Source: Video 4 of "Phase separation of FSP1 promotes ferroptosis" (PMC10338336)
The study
Ferroptosis is a cell death driven by lipid peroxidation, and the protein FSP1 protects cells against it. The authors study how icFSP1, a small-molecule FSP1 inhibitor found in a compound screen, acts on human FSP1 in cells.

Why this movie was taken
It is the washout experiment. Pfa1 cells (immortalised mouse fibroblasts, wild-type Gpx4) stably overexpress human FSP1 fused to EGFP and a Strep tag. The single greyscale panel should be the EGFP signal, showing where the fusion protein is. Live imaging was on a Nanolive 3D Cell Explorer at 37 °C. After a few images without drug, icFSP1 was added to 2.5 µM and recording continued for about 4 h. The dish was then washed once, refilled with medium without icFSP1, and recording restarted. The Methods give 5 min intervals. The clock, apparently h:min, begins at -00:15; the last frame reads "02:10 Wash out", so it probably restarts at washout (not stated). The Methods mention only about 1 h after washout. Scale bar 10 µm.

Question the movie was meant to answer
How is the FSP1 signal distributed in cells before icFSP1, while it is present, and after it is removed?

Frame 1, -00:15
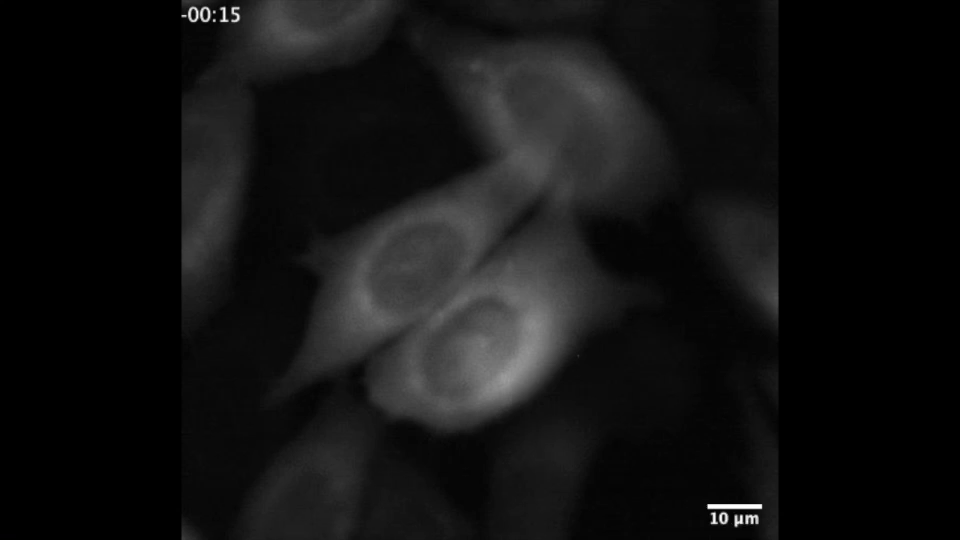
These fibroblasts carry human FSP1-EGFP, an NAD(P)H-using flavoenzyme known from other work to be N-myristoylated and so held on membranes, where it regenerates reduced ubiquinone and vitamin K. Those reduced quinones trap lipid radicals and stop peroxidation spreading through membranes. The cells also keep GPX4, which detoxifies lipid hydroperoxides independently, so inhibiting FSP1 need not kill them. The experiment asks whether icFSP1 changes where the protein sits, and whether removing the drug reverses that.

Before drug, FSP1-EGFP is spread through the cytoplasm of flat, attached cells with intact tapered processes. It is smooth at this resolution, with more signal around the nuclei, where the cell is thicker and internal membranes such as ER and Golgi are dense; the frame cannot separate these causes. The nuclei hold less signal, and some of that, including the brighter patch over the lower central nucleus, may be out-of-focus cytoplasm. No sharp rim marks the plasma membrane, so the signal cannot be divided here into membrane-bound and soluble pools. Brightness differs between neighbours, probably from unequal expression or focus. Apart from a few faint specks beside the upper cell's nucleus, FSP1 forms no obvious puncta: this is the dispersed baseline.

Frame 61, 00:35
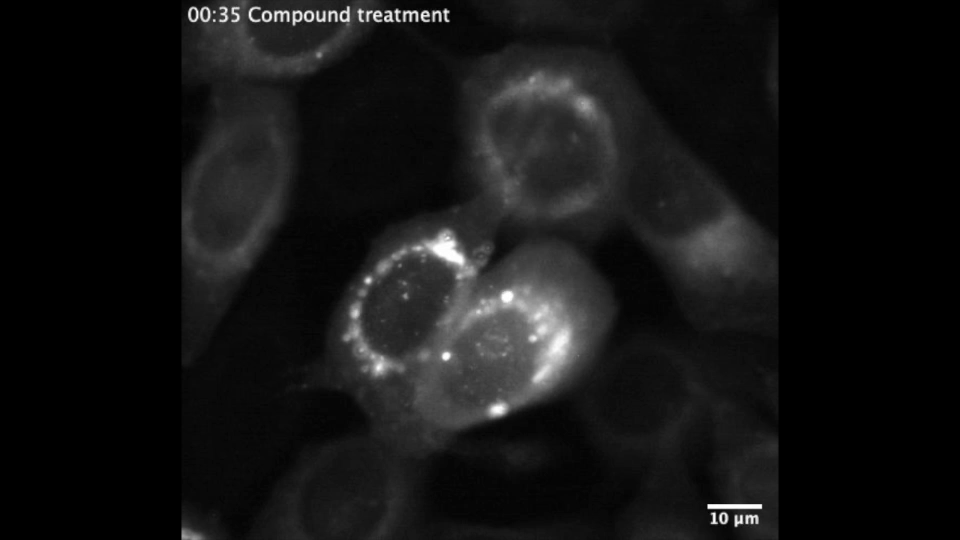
FSP1 leaves its dispersed pool and gathers into discrete bodies within about 5 minutes of icFSP1. It was still smooth at 00:00, but by 00:05 puncta fill the cytoplasm of the central pair and the upper cell, and by 00:10 they are brighter while the haze between them dims. That speed, with almost no change in total signal, points to redistribution of existing protein, not new synthesis. Drug-bound FSP1 probably self-associates into condensates, though solid aggregation or recruitment to vesicles would look similar here. If so, FSP1 would be drawn away from the membranes it protects.

A slower phase follows: scattered peripheral puncta become fewer, and larger, brighter bodies and patches crowd around the nuclei. Fusion, growth at the expense of small bodies, or inward transport could each do this; five-minute sampling cannot separate them. The far-left and right-hand neighbours stay mostly diffuse although they were about as bright as the upper cell when the drug arrived. A simple brightness threshold therefore does not explain who responds, unless their more compact, thicker shape exaggerates their FSP1 concentration.

The left cell of the central pair has withdrawn its processes and rounded somewhat, perhaps from stress or ordinary motility. No cell has visibly ruptured.

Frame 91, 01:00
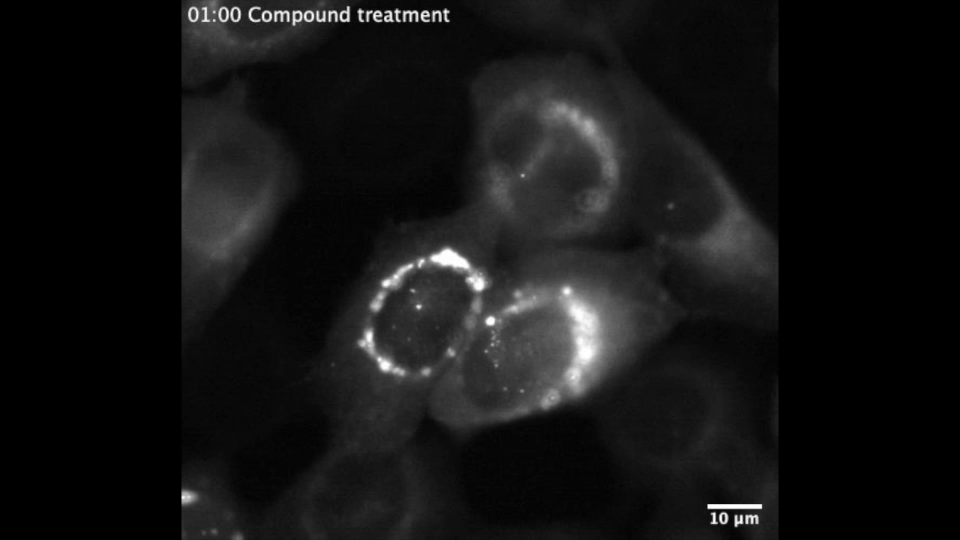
FSP1 is now being rearranged more than newly gathered, with bodies that formed early settling into dense assemblies around the nuclei. In the left cell of the central pair they form a tight, beaded ring around the nucleus, and its large cap persists. In its partner, separate patches join into a crescent on the nuclear side facing away from the neighbour. Diffuse FSP1 remains there, as expected if condensates coexist with a dilute pool. Two large round bodies in this cell approach each other by 00:45 and only one is seen at 00:50; they may have fused, but one could have left focus.

The upper cell's signal also becomes a one-sided crescent, with ring-like bodies beside it. These could be FSP1 coating vesicles or droplets, or defocused spheres, so membrane association remains possible.

The right cell of the pair extends a pointed process and its neighbour looks flatter, so the earlier rounding was probably not the start of death.

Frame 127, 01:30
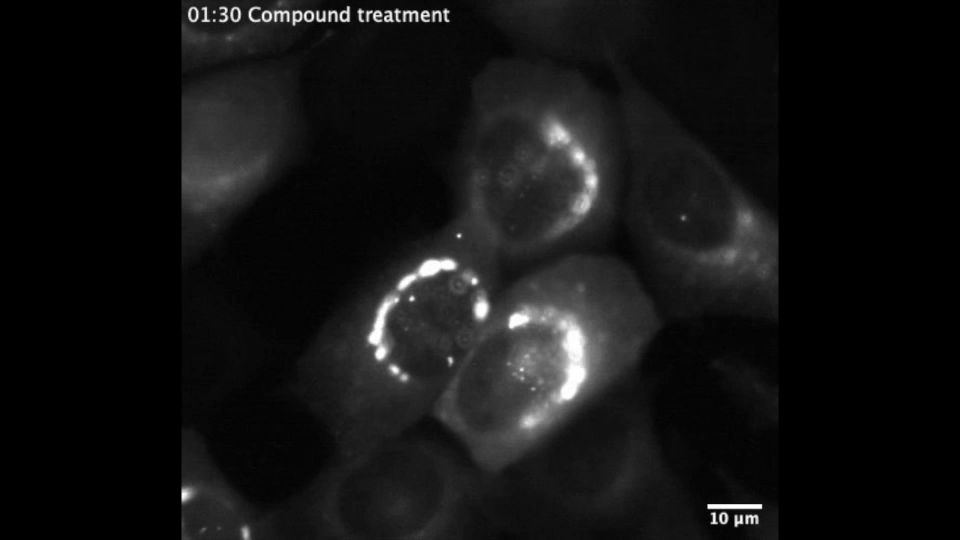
FSP1 bodies are now coarsening into fewer, larger assemblies. In the left cell of the central pair, beads along the nucleus give way to longer segments, and the ring opens on the side nearest its partner. In the partner, a round body beside the nucleus merges with adjacent beads into a wedge by about 01:10, and the crescent thickens. This fits coalescence, but small liquid droplets should round up, and these stay elongated for 15 minutes or more. They may be viscous or gel-like, or be spreading along perinuclear membranes.

The upper cell's smoother crescent resolves into beads, and by 01:30 the right-hand neighbour begins to show perinuclear bodies. Its response is therefore delayed rather than absent. Low expression does not readily explain the lag, because this cell was about as bright as the upper cell when icFSP1 was added; drug entry, cell shape or membrane state may also set the pace. The far-left neighbour, equally bright then, still has no large bodies.

Concentric rings now over several nuclei suggest that the earlier ring-like bodies were defocused puncta, weakening the vesicle-coating reading. Cells still reshape their edges and none ruptures, so FSP1 condensation alone has not visibly killed them.

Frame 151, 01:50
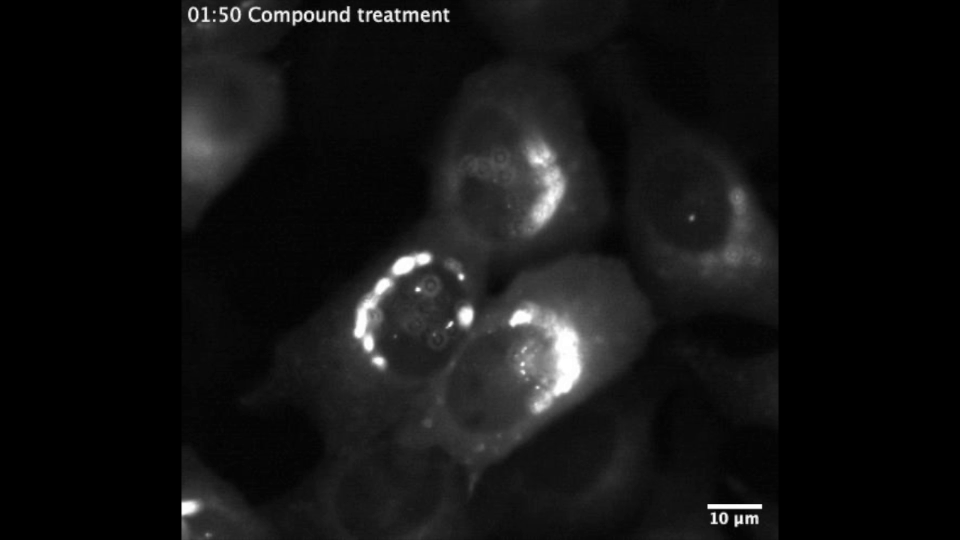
FSP1 assemblies are still consolidating, and some now behave like slow, viscous droplets. In the left cell of the central pair, two small beads at the lower end of the perinuclear chain become one elongated body by about 01:40, then a more compact one by 01:50. The body facing the partner also rounds up, and a long segment of the chain resolves into distinct ovals. These changes weaken the idea that the elongated shapes are fixed gels, although shifts in focus or nuclear position could contribute. A lone punctum reaches the chain by 01:35 to 01:40 and is no longer separate by 01:45; it probably joined, by diffusion or transport.

In the partner and upper cell, the crescents shorten and become denser, probably by further coalescence or compaction of perinuclear membranes. Fine puncta over the partner's nucleus stay separate, so neighbouring bodies do not always merge. Diffuse FSP1 remains, and the partner draws in its lower edge, leaving a thin process, without visible rupture.

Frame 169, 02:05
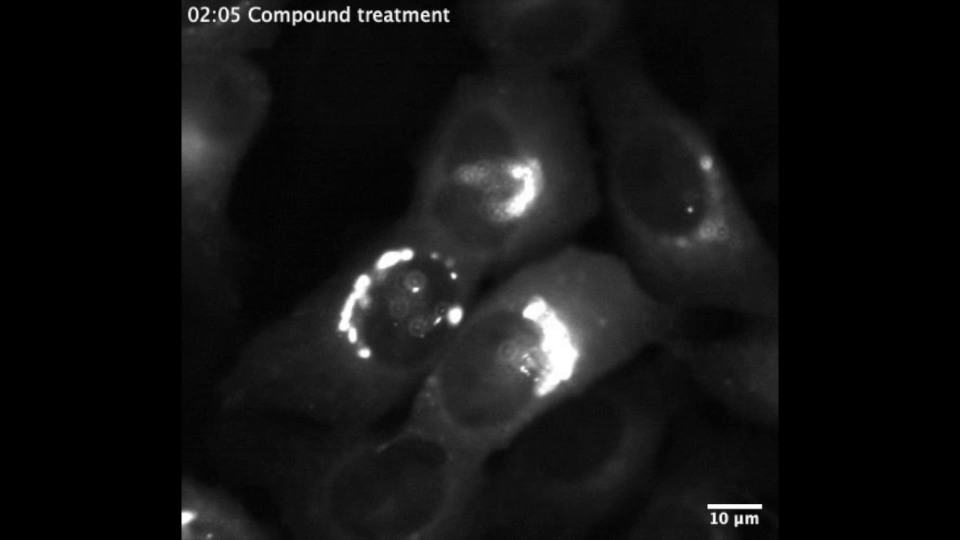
FSP1 assemblies are now mainly compacting, and one pair of bodies is partway through what looks like a slow merger. In the left cell of the central pair, two bodies at the top of the perinuclear chain, still distinct at 01:55, become continuous by 02:00; at 02:05 a notch remains, but bright material still bridges them. A neck that outlasts contact by minutes is expected when viscous material joins, although overlap in projection cannot be excluded. Most of the chain otherwise keeps its order and elongated shapes, as expected for viscous or tethered material.

In the partner, the upper body comes up against a shorter, thicker crescent. The upper cell's crescent contracts into a hook, with a fainter arm lying between two dark nuclear regions, either lobes of one nucleus or two nuclei. Similar inward gathering in both cells could reflect cytoskeletal packing or condensate cohesion; nuclear movement may contribute.

The partner replaces its lower process with one beneath its neighbour, and the left cell spreads its edge, so both remain motile, with diffuse FSP1 persisting.

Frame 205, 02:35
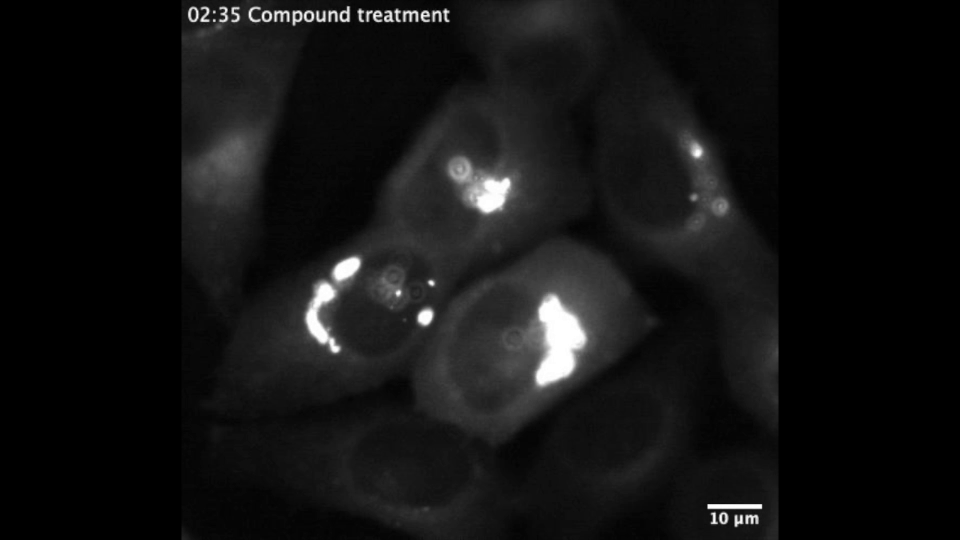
FSP1 bodies now fuse and slowly round up, as expected of very viscous liquid-like condensates. In the left cell of the central pair, the notch between the two bodies at the top of the chain fills to give one smooth rod by 02:15, which then shortens into a thicker oval by 02:35. A small elongated body also touches the rounded body facing the partner by about 02:25 and is no longer separate by 02:35. The segment lower in the chain takes in the oval at its end by about 02:10, but by 02:35 it has thinned at its middle, so merging and stretching act on the same material. These bodies are too bright for the display to show whether a boundary survives inside them.

The upper cell's hook collapses into a compact mass, and its faint arm resolves into one round body, whose rings fit a defocused sphere. The partner's crescent shortens into a lobed mass; most of the fine puncta beside it are lost by 02:30, by merging or leaving focus.

Diffuse FSP1 persists, and no cell visibly ruptures.

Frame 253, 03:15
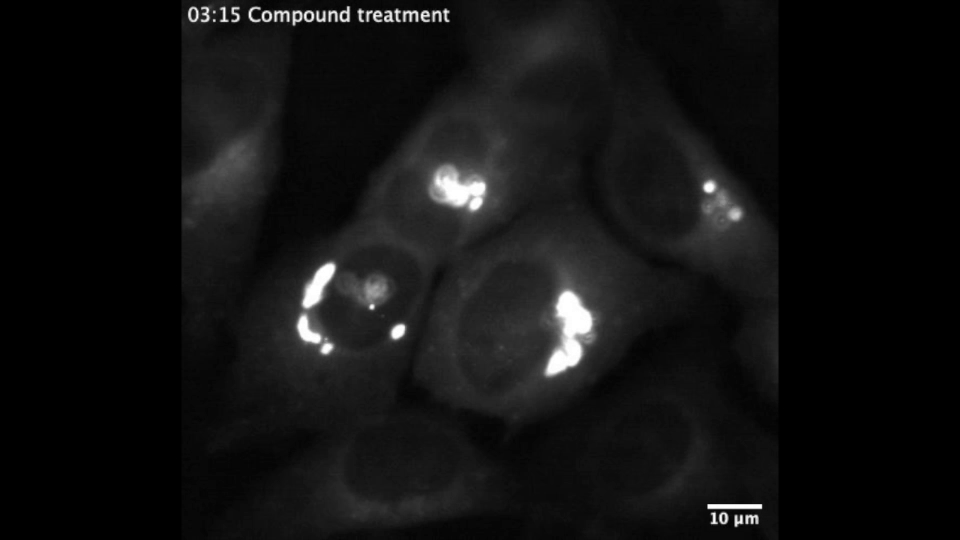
FSP1 condensates keep coarsening by contact and slow merging, and some also part. In the left cell of the central pair, a small punctum moves along the nuclear edge facing the partner, reaches the larger body there by about 03:05, and by 03:15 only one oval remains. This stepwise approach favours capture and fusion over loss of focus. The chain's lower segment breaks in two at about 02:40; its upper part then meets the oval at the top of the chain by about 02:55, and they form one long rod by 03:15 while a gap opens below. One body thus changes partners along the chain, perhaps because the nucleus moves or because its ends contract. Over this nucleus, separate out-of-focus rings draw together into one hazy cluster.

The upper cell's round body closes on the main mass and overlaps it, though fusion is unproven. The partner's mass draws apart into two lobed parts by about 03:00, so it had probably not fully merged earlier. Puncta in the right-hand neighbour draw together.

The partner spreads from about 02:55 as its diffuse FSP1 dims; thinning could explain this, as could further depletion or bleaching. No cell ruptures.

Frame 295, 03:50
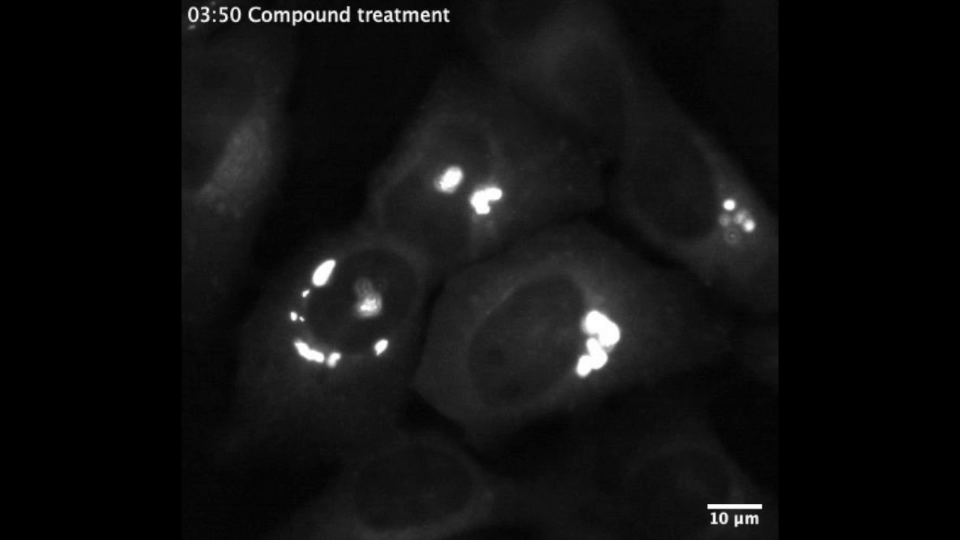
FSP1 condensates now shed pieces as well as merge, so forces inside the cell can pull apart material that was touching or only partly fused. In the left cell of the central pair, the tail of the long rod comes away from about 03:20, and by 03:30 several small beads span the gap to the lower segment. A viscous thread stretched until it breaks would leave such beads, but incompletely joined bodies being separated would look similar. The rest of the rod stays in one piece, and the two bodies that met earlier do not reappear as a pair, which fits real fusion. It shortens from about 11 to 6 µm by 03:50 without widening in view, so it may be thickening or tilting out of the focal plane, or losing material to its neighbours.

The upper cell's round body sharpens into a compact oval and separates from the main cluster by about 03:40, then the gap widens; their earlier overlap was not stable fusion. Cytoskeletal pulling or nuclear movement could drive both separations.

The partner's mass moves with the nuclear edge, and its lobes become more distinct. Diffuse FSP1 persists without clear recovery to baseline, so this breakup is not evident dissolution; no cell ruptures.

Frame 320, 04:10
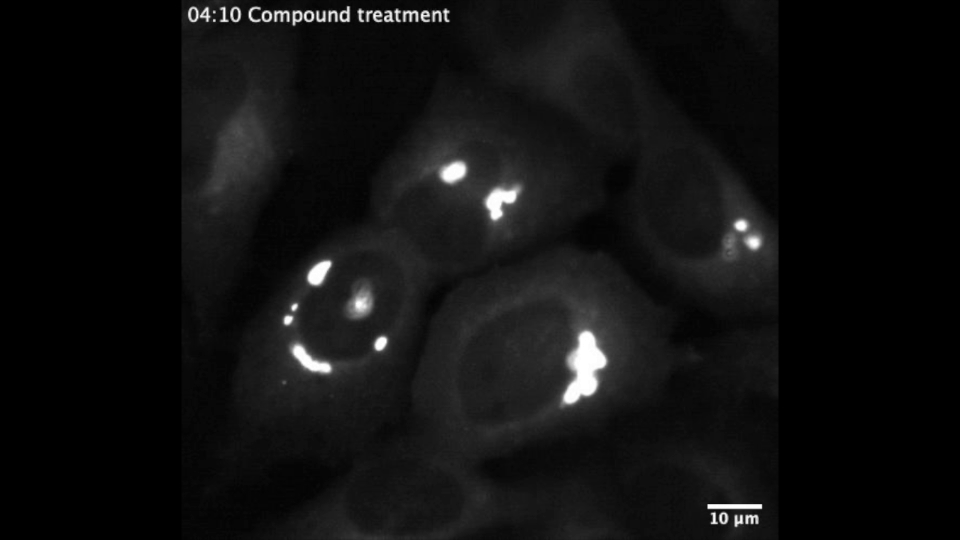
FSP1 condensates can still join about four hours into icFSP1, with small bodies merging and smoothing within 5 to 10 minutes while large ones keep their lobes. In the left cell of the central pair, two tiny beads in the chain's gap become one round bead by about 04:00. Over the same time the lower segment takes in the small body at its end, then smooths into one curved rod by 04:10, and the body facing the partner shortens toward an oval. The gap itself persists, so local merging continues without the chain rejoining. In the right-hand neighbour, adjacent puncta also combine, though defocused ones remain separate. Surface tension working against high viscosity would give this size dependence. The material may nevertheless be stiffening: in the study's companion photobleaching movies, bleached bodies regain about half their signal after 2 h of icFSP1 but almost none after 4 h.

The partner's large mass realigns along the nuclear edge with its lobes intact, and the upper cell's cluster draws out a thin tip. Cytoskeletal or nuclear forces probably reshape both faster than they can round up.

The partner withdraws its pointed right side, leaving a thin remnant, without rupture. Diffuse FSP1 persists, with no sign of dissolution while the drug remains.

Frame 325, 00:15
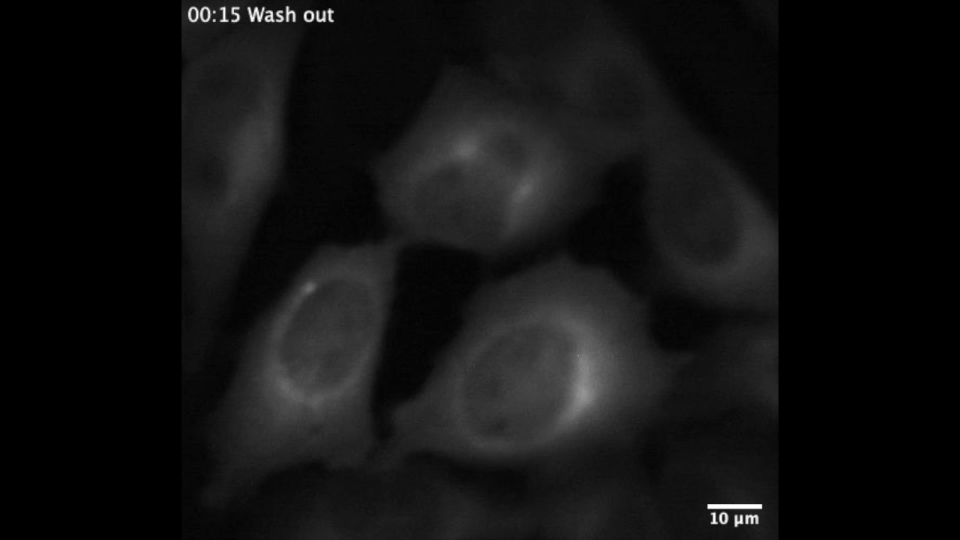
FSP1 has largely returned to its dispersed state after icFSP1 was removed, so the condensates needed the drug to persist. By 00:15 on the apparently restarted washout clock, the large bodies are gone from all the responding cells, and diffuse FSP1 is brighter in the central pair and upper cell. Focus is softer, but bodies that bright would still show as glowing blurs. Drug leaving the cells probably lowered FSP1's self-association, so molecules escaped from the condensates. The cytoplasmic gain favours release over degradation and makes irreversible aggregation unlikely. The far-left neighbour, which never formed large bodies, does not brighten, so changed exposure is an unlikely cause. Depletion therefore explains part of the earlier dimming, but FSP1 signal in the central pair stays below its pre-drug level and the far-left cell also dimmed, so bleaching or cell spreading probably contributed.

Soft signal remains beside the partner's nucleus and at two sites in the upper cell, near the former bodies. This could be undissolved remnants or FSP1 back on dense perinuclear membranes; a speck in the left cell looks more like a remnant. The central pair keep intact nuclei and spread tapered edges, so they survived. The dissolution itself was not recorded, so its rate is unknown.

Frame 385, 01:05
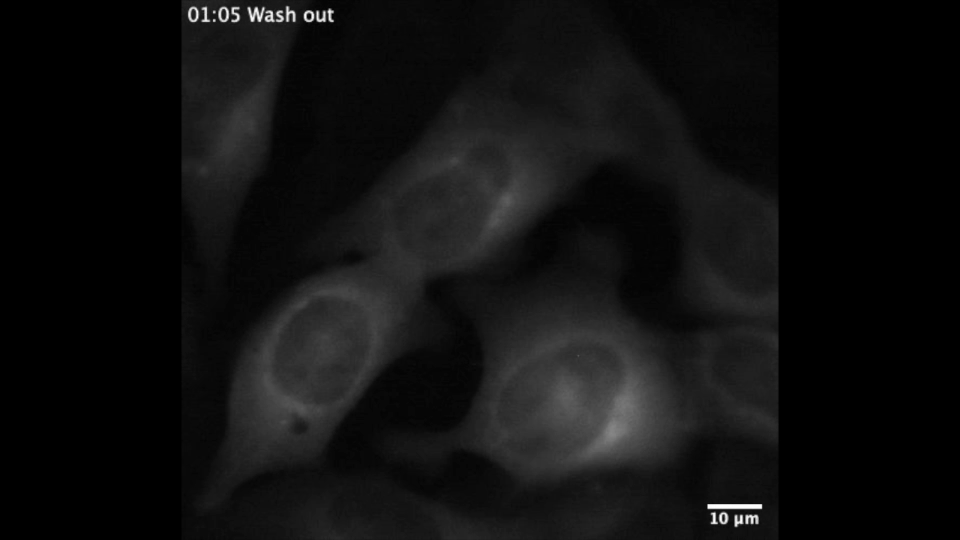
FSP1 stays dispersed for about another 50 minutes without icFSP1, with no condensates re-forming, so recovery is stable and the last remnants seem to be clearing. The left cell's bright speck on the nuclear edge is sharp at 00:20, fainter by 00:30 and gone by 00:40; it probably dissolved, though it could have left focus. The upper cell's two soft patches also weaken, leaving a beaded streak and a small speck beside the nucleus.

A thin, nearly continuous FSP1 rim now outlines the left cell's nucleus, as expected if released protein is back on nuclear envelope and ER membranes. The partner's crescent persists as a broad, textured patch beside the nucleus, which fits Golgi or dense ER better than leftover condensate, but no organelle marker confirms this. From about 00:50 a soft glow also appears over the partner's nucleus and the two dark spots inside it, probably nucleoli, fade; FSP1-bearing cytoplasm or membranes probably now lie above or below the nucleus.

The left cell gains a growing hole in its FSP1 signal, probably a vacuole or lipid droplet. It now abuts the upper cell, while the partner withdraws its broad process and spreads on another side, so all three remain motile and intact.

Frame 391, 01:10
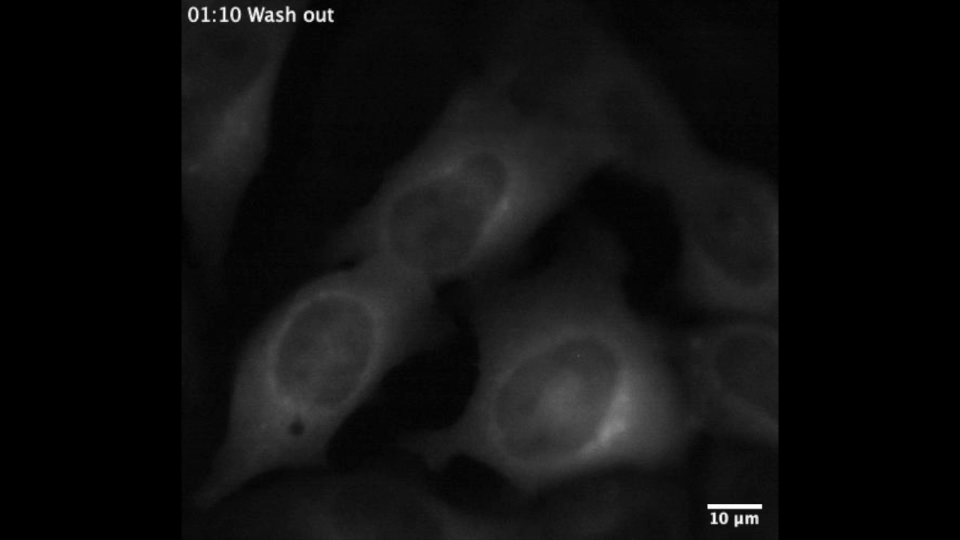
FSP1 stays dispersed and membrane-like without icFSP1, and no condensates re-form over these five minutes. The small speck beside the upper cell's nucleus fades, and its beaded streak becomes a thinner, smoother band along the nuclear edge. This fits either the last clustered FSP1 dispersing or a slight shift in focus, since a speck in the far-left cell dims as well. The left cell's nuclear rim also evens out, as expected for FSP1 spread over nuclear envelope and ER. The partner's perinuclear patch, by contrast, barely changes, which again favours a stable membrane-rich region over shrinking condensate.

The upper cell's smaller dark nuclear region now has its own curved outline pressed against the larger one, so this cell holds either two unequal nuclei or one deeply lobed nucleus; without a DNA marker the two cannot be told apart. The left cell's signal-free hole looks rounder and slightly smaller, so its earlier growth has not continued. The partner retracts its thin process further, and all three cells remain intact.

